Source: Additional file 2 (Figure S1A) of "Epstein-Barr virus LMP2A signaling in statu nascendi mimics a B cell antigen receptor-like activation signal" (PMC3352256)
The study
The authors use DT40 chicken B cells in which 4-hydroxytamoxifen (4-HT) switches on LMP2A by Cre/loxP recombination, with no other EBV signalling protein present. They ask what signalling follows in the first hours of expression and how it compares with B cell antigen receptor signalling.

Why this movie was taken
It is one of two time-lapse movies (S1A and S1B) of DT40 cells loaded with the calcium dye Fluo-3 (green, brighter when cytosolic calcium rises). The set is titled as imaging of calcium in LMP2A-expressing cells. The caption does not say whether S1A shows LMP2A-expressing cells or a control, nor whether any stimulus is added; this is unsure. Single panel, one field of many cells, black borders at the sides. Induction time, frame interval, total duration and scale are not given, and no clock or scale bar is visible in the first and last frames.

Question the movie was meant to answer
Does cytosolic calcium in individual cells change over time without or with LMP2A expression, and if so in which cells and with what time course?

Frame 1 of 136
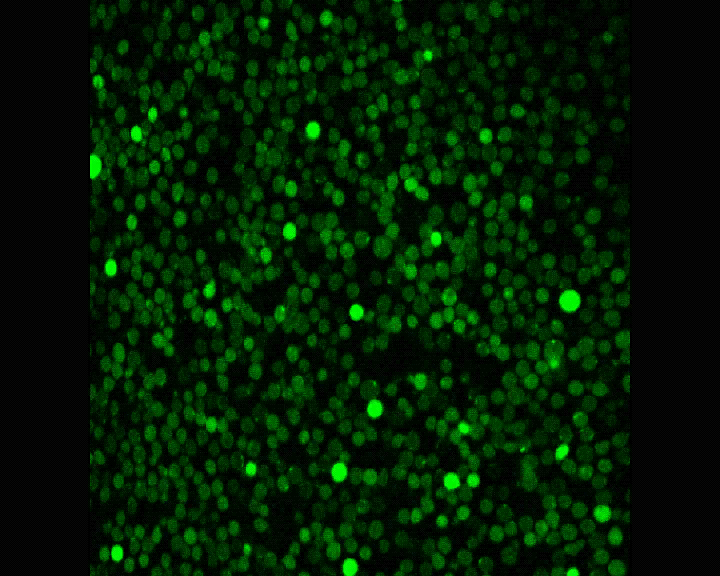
These DT40 chicken B cells hold cytosolic calcium near 100 nM at rest, as is typical of lymphocytes, by pumping it out of the cell and into the ER. When the B cell receptor is engaged, Lyn and Syk act on its ITAM motifs and activate PLCγ2. The IP3 this makes opens ER calcium channels, and the emptied store then triggers entry from outside through STIM and Orai. LMP2A carries an ITAM-like motif that also recruits Lyn and Syk, so it could feed this pathway without antigen; in EBV-transformed human B cells it is known instead to blunt receptor-triggered calcium. The experiment asks which happens soon after LMP2A is switched on, though whether these cells express it is not stated.

At this moment the population looks mostly at rest: several hundred round, separate cells show dim, fairly even Fluo-3 signal, while perhaps twenty scattered cells are very bright. These bright cells do not cluster, which argues against a locally spreading signal. They may be spiking spontaneously, signalling through LMP2A, or dying with leaky membranes. Because Fluo-3 is not ratiometric, uneven dye loading could also explain them. Time should help separate these: spikes should fall back, whereas damaged or overloaded cells should stay bright.

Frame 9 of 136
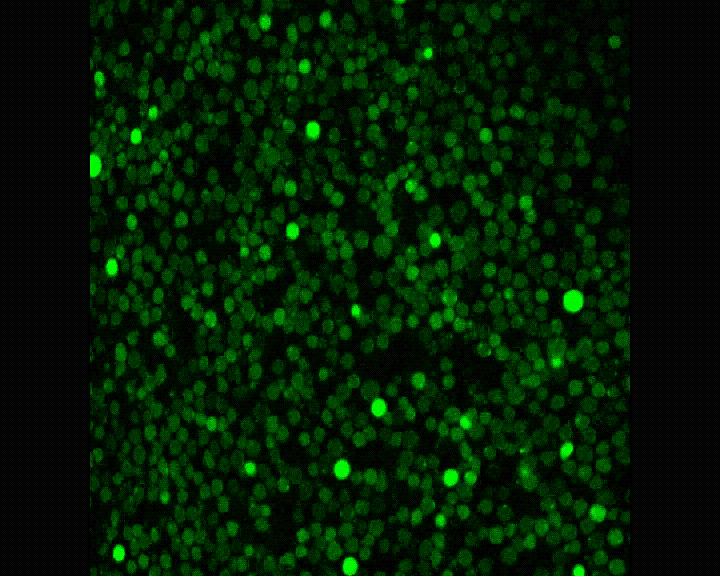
Most of the DT40 population is still holding calcium at rest, with no shared rise that would suggest a stimulus reaching every cell. Most of the very bright cells, including the largest, have stayed bright throughout. That fits sustained calcium overload, damage or heavy dye loading better than brief spikes, though a long plateau of calcium entry remains possible without a time scale.

A few cells do change, each on its own schedule. Left of centre, one bright cell loses about a third of its Fluo-3 signal within two frames and keeps fading at unchanged size, as expected when release stops and pumps clear calcium. One round cell near the upper edge jumps from modest to strong signal by the end of the interval, also with a steady outline. Its neighbours stay dim, so this is probably a cell-autonomous rise, with ER release as one possible source. Another near the upper corner brightens weakly while looking larger, so focus may contribute. Conversely, one bright cell near the centre contracts to under half its area while its core stays bright. Pumps would dim it evenly, so leaving the focal plane is likelier, with shrinkage or dye loss as alternatives. None of this yet points to LMP2A.

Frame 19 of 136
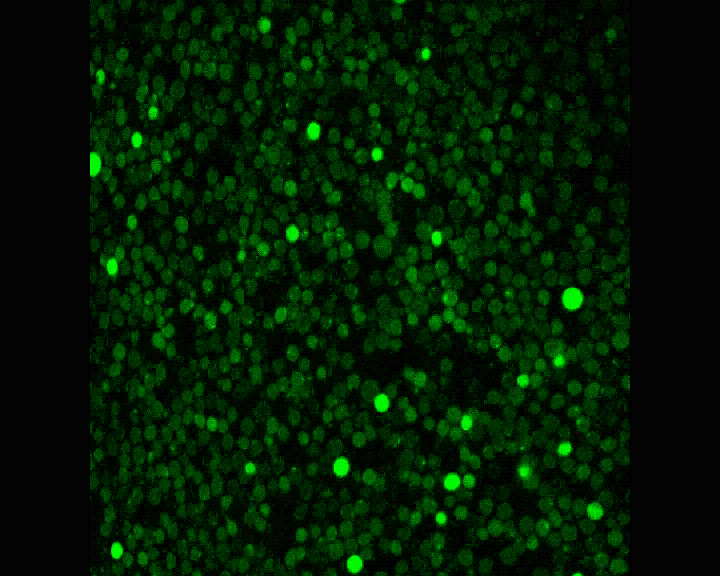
Individual DT40 cells are now raising and lowering calcium independently while the population stays near rest. Near the upper edge, the cell that had just jumped drops, partly rebounds and drops again at constant outline, while another bright cell there fades smoothly toward its neighbours' level. The weak riser near the upper corner also fades. Such reversals are what brief spikes should do: IP3 receptors close, SERCA refills the ER and plasma membrane pumps export the rest.

Two bright cells appear elsewhere, but in another way. One in the lower part of the field, below the largest bright cell, builds up over several frames, and one above the centre turns on near the end. Each starts as a small bright spot beside a dim cell that does not change, then widens. An already bright cell moving into focus fits this at least as well as calcium release. The small central remnant vanishes, consistent with leaving focus or losing dye.

The largest bright cells still do not recover, so they look increasingly like overloaded or dye-rich cells. Sporadic spiking could be LMP2A signalling or spontaneous receptor activity, and these frames cannot separate them.

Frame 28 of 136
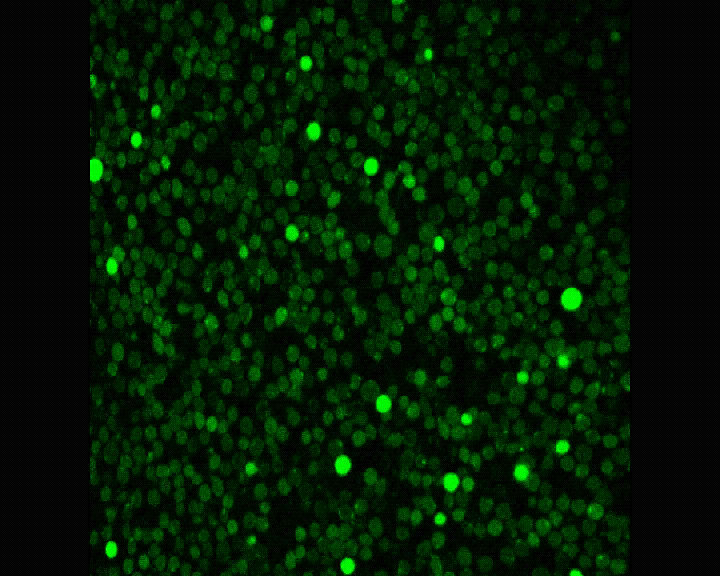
Some DT40 cells now show distinct calcium time courses while the rest of the population stays near baseline. The cell near the upper edge that spiked before rises sharply, partly relaxes, then brightens again without changing outline. Repeated rises suggest that its ER store refills between releases, as in other cells where calcium first promotes and then inhibits IP3 receptor opening. Nearer the lower corner, one cell quickly loses about two-fifths of its Fluo-3 signal at constant size, as expected if pumps clear its calcium.

Other changes look more like movement through the focal plane. The cell above the centre stays bright and widens while shifting about one cell diameter. In the lower field, a hazy bright patch sharpens into a full, near-saturated disc. The cell just below the largest one brightens, but its outline widens and narrows with its signal, so a calcium rise there is unsure. A plateau of entry through Orai remains possible in any of them.

The largest bright cells remain unchanged. A minority therefore handles calcium actively, but this cannot be assigned to LMP2A.

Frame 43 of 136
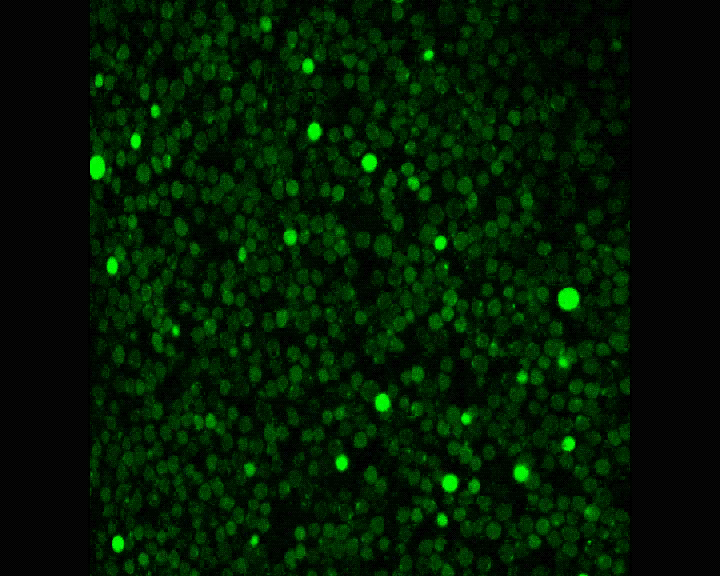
Calcium may be cleared slowly in two DT40 cells below the largest bright cell, where both lose Fluo-3 signal step by step. Export and SERCA uptake could do this in the dimmer one. The brighter one also narrows to about half its imaged area, so movement out of focus explains part or all of its loss. The cell near the upper edge stays bright except for one brief dip, from which it recovers at unchanged size. That fits sustained elevation with a short interruption, perhaps renewed release or entry. The cell above the centre stays bright throughout.

Persistent brightness is not always permanent. One large bright cell in the lower part of the field shrinks to a smaller bright profile, and another at the lower edge contracts over several frames and disappears. The central remnant also returns for about three frames as a small spot. Round profiles that contract with bright cores are what cells leaving the focal plane would show, although shrinkage with dye loss during death remains possible. Neighbours stay near baseline, so there is still no shared response and nothing that identifies LMP2A as the cause.

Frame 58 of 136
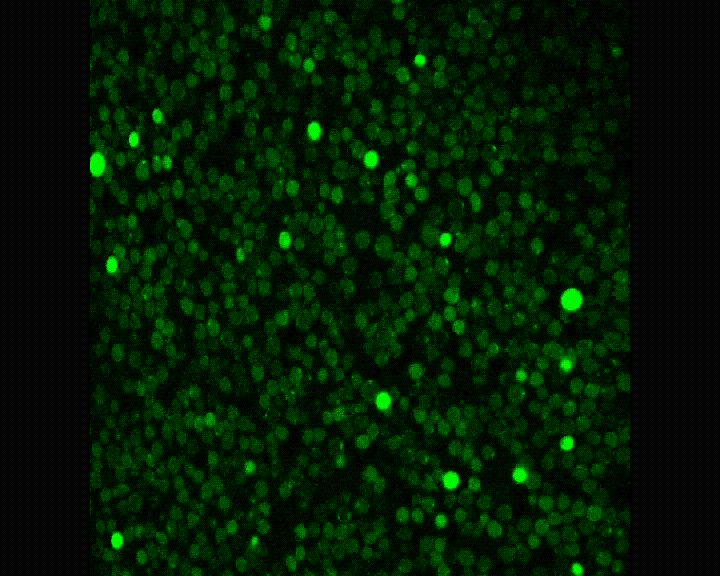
Brief calcium release followed by rapid clearance is the best reading of one DT40 cell near the upper edge. It flares late in the interval to more than twice its starting Fluo-3 signal, then falls back within a few frames, all at constant outline, while the bright cell beside it stays high. The nearby upper-edge cell that had flared repeatedly now ends its long plateau: it drops part-way in steps and stays lower, also without shrinking. Elevated calcium can therefore also subside slowly, and pumps could explain both.

Just below the largest bright cell, one cell brightens again before partly relaxing. Its imaged area nearly doubles and then falls with the signal, so movement in and out of focus is at least as likely as renewed release.

Two cells in the lower field follow another course: one shrinks to a small spot and then faint haze, the other contracts and disappears. Leaving the focal plane fits best, with dye loss during death as an alternative. The largest cell and most resting neighbours remain unchanged, so activity is still sporadic and its link to LMP2A unresolved.

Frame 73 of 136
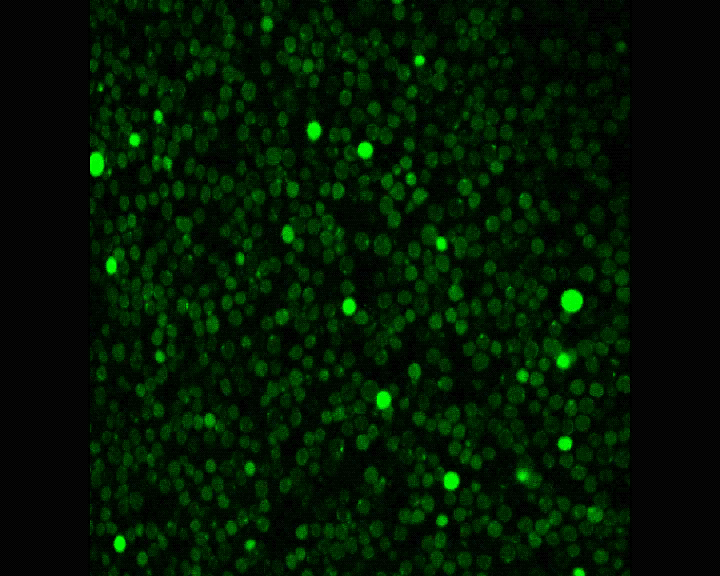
A bright DT40 cell reappears near the centre, probably by moving back into focus. It returns where a bright cell had earlier contracted and vanished: a small bright spot widens within about two frames to a full disc of the former size, then stays at near-maximal Fluo-3 signal while the dim cell beside it is unchanged. A fast release through IP3 receptors opening together could also raise the signal steeply, but should brighten a cell of constant outline. Midway down toward the left edge, another small bright profile appears, fades after a few frames and brightens again by the end, so it is not one clean pulse, and its changing size again allows focus.

Slow clearance is clearer in the upper-edge cell that had flared, which keeps sinking toward its neighbours' level at constant outline.

One bright cell in the lower field loses its sharp outline and becomes a smaller, hazier patch. It had sharpened from such a patch earlier, so defocus is more likely than membrane failure. The cell just below the largest one dims and brightens as its outline narrows and widens, so calcium need not be fluctuating. Most neighbours stay at rest, and the activity is not attributable to LMP2A.

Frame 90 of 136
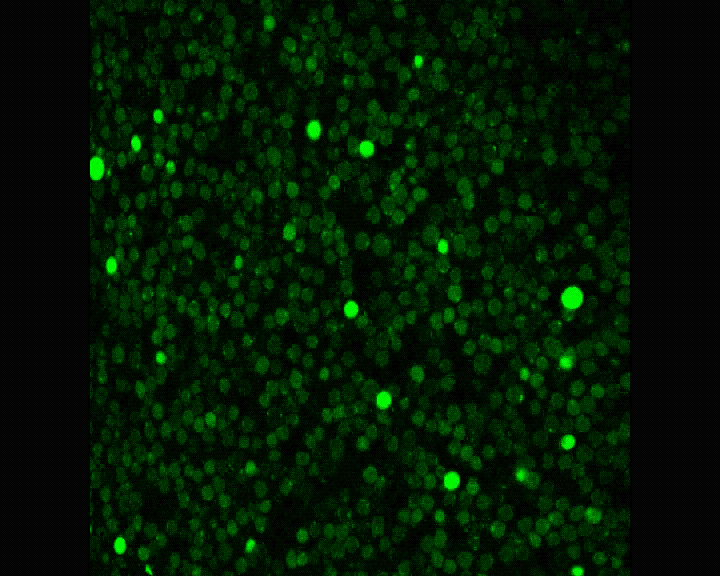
Most DT40 cells, resting or bright, keep the calcium state they already had, so this stretch is quieter than the last. The cell near the centre holds near-maximal Fluo-3 signal and a constant outline throughout. A single IP3-driven release should have been falling by now if it followed the brief flares seen elsewhere. A dye-rich or overloaded cell that has returned to focus therefore fits best, with sustained entry as an alternative, although saturation could hide a partial decline. The flickering cell toward the left edge also stays moderately to strongly bright rather than dropping back.

A modestly bright cell above the centre returns to near its neighbours' level within a few frames, perhaps by clearance. The cell just below the largest one and its dimmer neighbour weaken gradually, but both also narrow, so focus may contribute.

The hazy patch in the lower field contracts to a small core and begins to recover at the end. Leaked dye would not gather again, which favours a cell moving through the focal plane. No shared rise appears, so nothing here points to LMP2A.

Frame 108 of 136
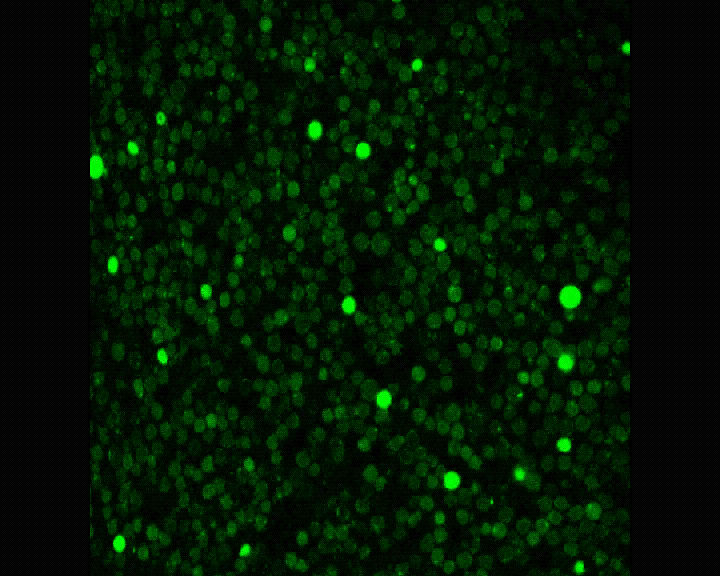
Calcium release probably begins in two DT40 cells, each on its own. In the last frame, one cell left of centre jumps to about three times its Fluo-3 signal, and the repeatedly active cell near the upper edge brightens at the same time. Both keep their outlines, which favours calcium over focus. The first is probably the cell left of centre that was bright and fading at the start, so it may release more than once. They lie far apart with resting cells between them, so coincidence is more likely than a spreading signal. Such a steep rise suits IP3 receptors opening together, but whether it is a pulse or a plateau remains to be seen. A third cell, at the upper corner, had brightened a few frames earlier and stays bright.

The cell just below the largest one brightens and widens again while its dimmer neighbour keeps fading, which focus could explain. Beside the largest cell, a hazy patch appears in the last frame. Toward the upper left, a long-bright cell dims gradually and its centre becomes darker than its rim, suggesting falling calcium or dye loss. The bright central cell still does not recover. Resting cells show no shared rise, leaving LMP2A's role unresolved.

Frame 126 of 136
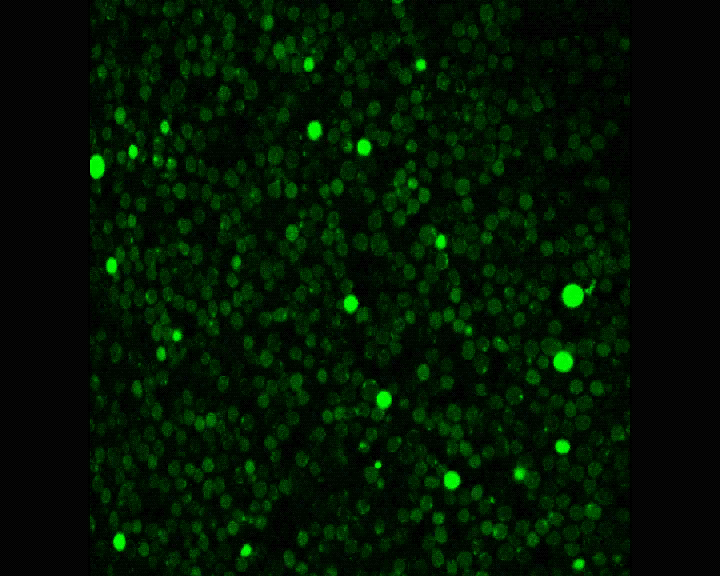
A bright DT40 cell arrives beside the largest bright cell and then probably ruptures. It enters a gap between dim cells that stay where they were, first as a small bright disc that widens and moves into contact, so it was probably already rich in calcium or dye when it came into focus. It holds near-maximal Fluo-3 signal for about fourteen frames, then abruptly gives way to an irregular bright strand that thins further. Pumps, or drift out of focus, would leave a round profile, so membrane failure with dye loss is more likely. Whether calcium overload came first is not shown, because its rise was not seen. This is the clearest support yet for dying cells among the bright ones.

The cell left of centre that had just brightened is back near its neighbours' level within about two frames, so its rise was a brief pulse, consistent with release and quick clearance. Its counterpart near the upper edge also falls, then flares again at the end, suggesting a refilled store. Just below the largest cell, one cell stays near-maximal while its imaged area grows by about two-fifths, through swelling or focus. Resting cells still show no shared response attributable to LMP2A.

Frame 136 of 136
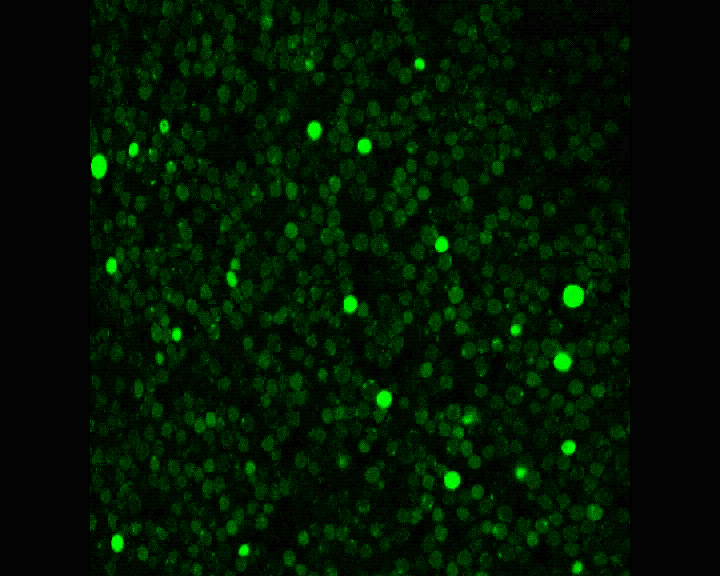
Single DT40 cells are still releasing and clearing calcium on their own schedules. The cell near the upper edge drops sharply, flares again within about two frames, then fades, always at the same outline. With its earlier flares, this makes it the best candidate for a true oscillator, probably refilling its ER between IP3-receptor openings. A cell toward the left edge gives one similar short flare.

Two others, one left of centre and one between the two largest bright cells, switch on and remain bright at the end, too late to tell pulse from plateau. The first was visible as a dim cell and brightens over its whole outline, so a calcium rise is likely. The second appears small and abruptly beside a dim cell, so drift into focus is as likely. The strand beside the largest cell thins to a faint, ragged remnant, supporting rupture and dye loss there.

The movie thus ends with sporadic, cell-autonomous calcium activity, a few persistently bright cells and a mostly resting population. If these cells express LMP2A, it causes no visible synchronous rise here; a weak or earlier effect would need the control.

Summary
Resting B cells keep cytosolic calcium low by pumping it into the ER and out of the cell. Receptor-type signalling through Lyn, Syk and PLCγ2 makes IP3, which opens ER channels, and store emptying then triggers entry through Orai. LMP2A could feed this pathway: earlier work reports both receptor-like calcium fluxes on its expression and block of receptor signalling (PMC3540077).

Here, most of about 650 DT40 cells stay at low Fluo-3 signal from frame 1 to 136, while about twenty are very bright. The typical cell dims by roughly a third. A few cells flare at constant outline, the best sign of release and clearance: near the upper edge (frames 54–58), left of centre (fading from frame 1, then one frame at 108) and toward the left edge (129–131). One upper-edge cell rises repeatedly (9, 21, 27), holds a plateau to about 51, declines, then flares again (108, 126–132). Many other bright cells widen from, or contract to, a small spot, including those above the centre (from 18) and near it (lost by 18, back at 69–70); focal movement explains these best. A bright cell beside the largest one arrives at 108–109 and gives way to a ragged strand at 123, probably by rupture. The frame interval is unknown and about one frame in three repeats the previous image, so no rate can be given in seconds.

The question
The movie answers this partly. Cytosolic calcium probably changes in a small minority of scattered cells, without synchrony, as brief flares and one repeatedly active cell. Most cells show no visible rise, although gradual dimming could hide a small shared one.

Whether LMP2A matters is not settled, because expression state, induction time and stimulus are unstated for both movies. The companion, S1B, is far more active: at a similar cell count, about 160 cells rather than about 20 are very bright at the start, and brief rises of at least 80% occur at about 66 sites against 26 here, repeating at 23 against 4. Some of the 26 are focal arrivals. Dye loading and detector gain may differ and affect brightness more than these relative rises. S1A therefore looks like the quieter condition; if S1B expresses LMP2A, S1A is probably its control, and LMP2A would promote asynchronous spiking. A rise completed before frame 1 would be missed.

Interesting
1. One upper-edge cell flares repeatedly at constant outline while its neighbours rest. Its ER store may refill between IP3-driven releases. Confidence is fairly high that signal oscillates, low on the mechanism. Test with a ratiometric dye, then by blocking PLC or removing external calcium.

2. A bright cell moves against the largest one, stays near-maximal for about fourteen frames, then becomes a ragged strand. It probably ruptured, but its calcium rise was not seen, so overload cannot be placed before membrane failure. Confidence is moderate that it died. Test with propidium iodide and annexin V alongside calcium imaging, and focal stacks to follow cells in depth.

3. The resting population dims by about a third. Bleaching or export of Fluo-3 by anion transporters is likelier than a real calcium fall. Confidence is high in the dimming, low in its cause. Test by adding probenecid, lowering illumination, and calibrating with ionomycin then EGTA.

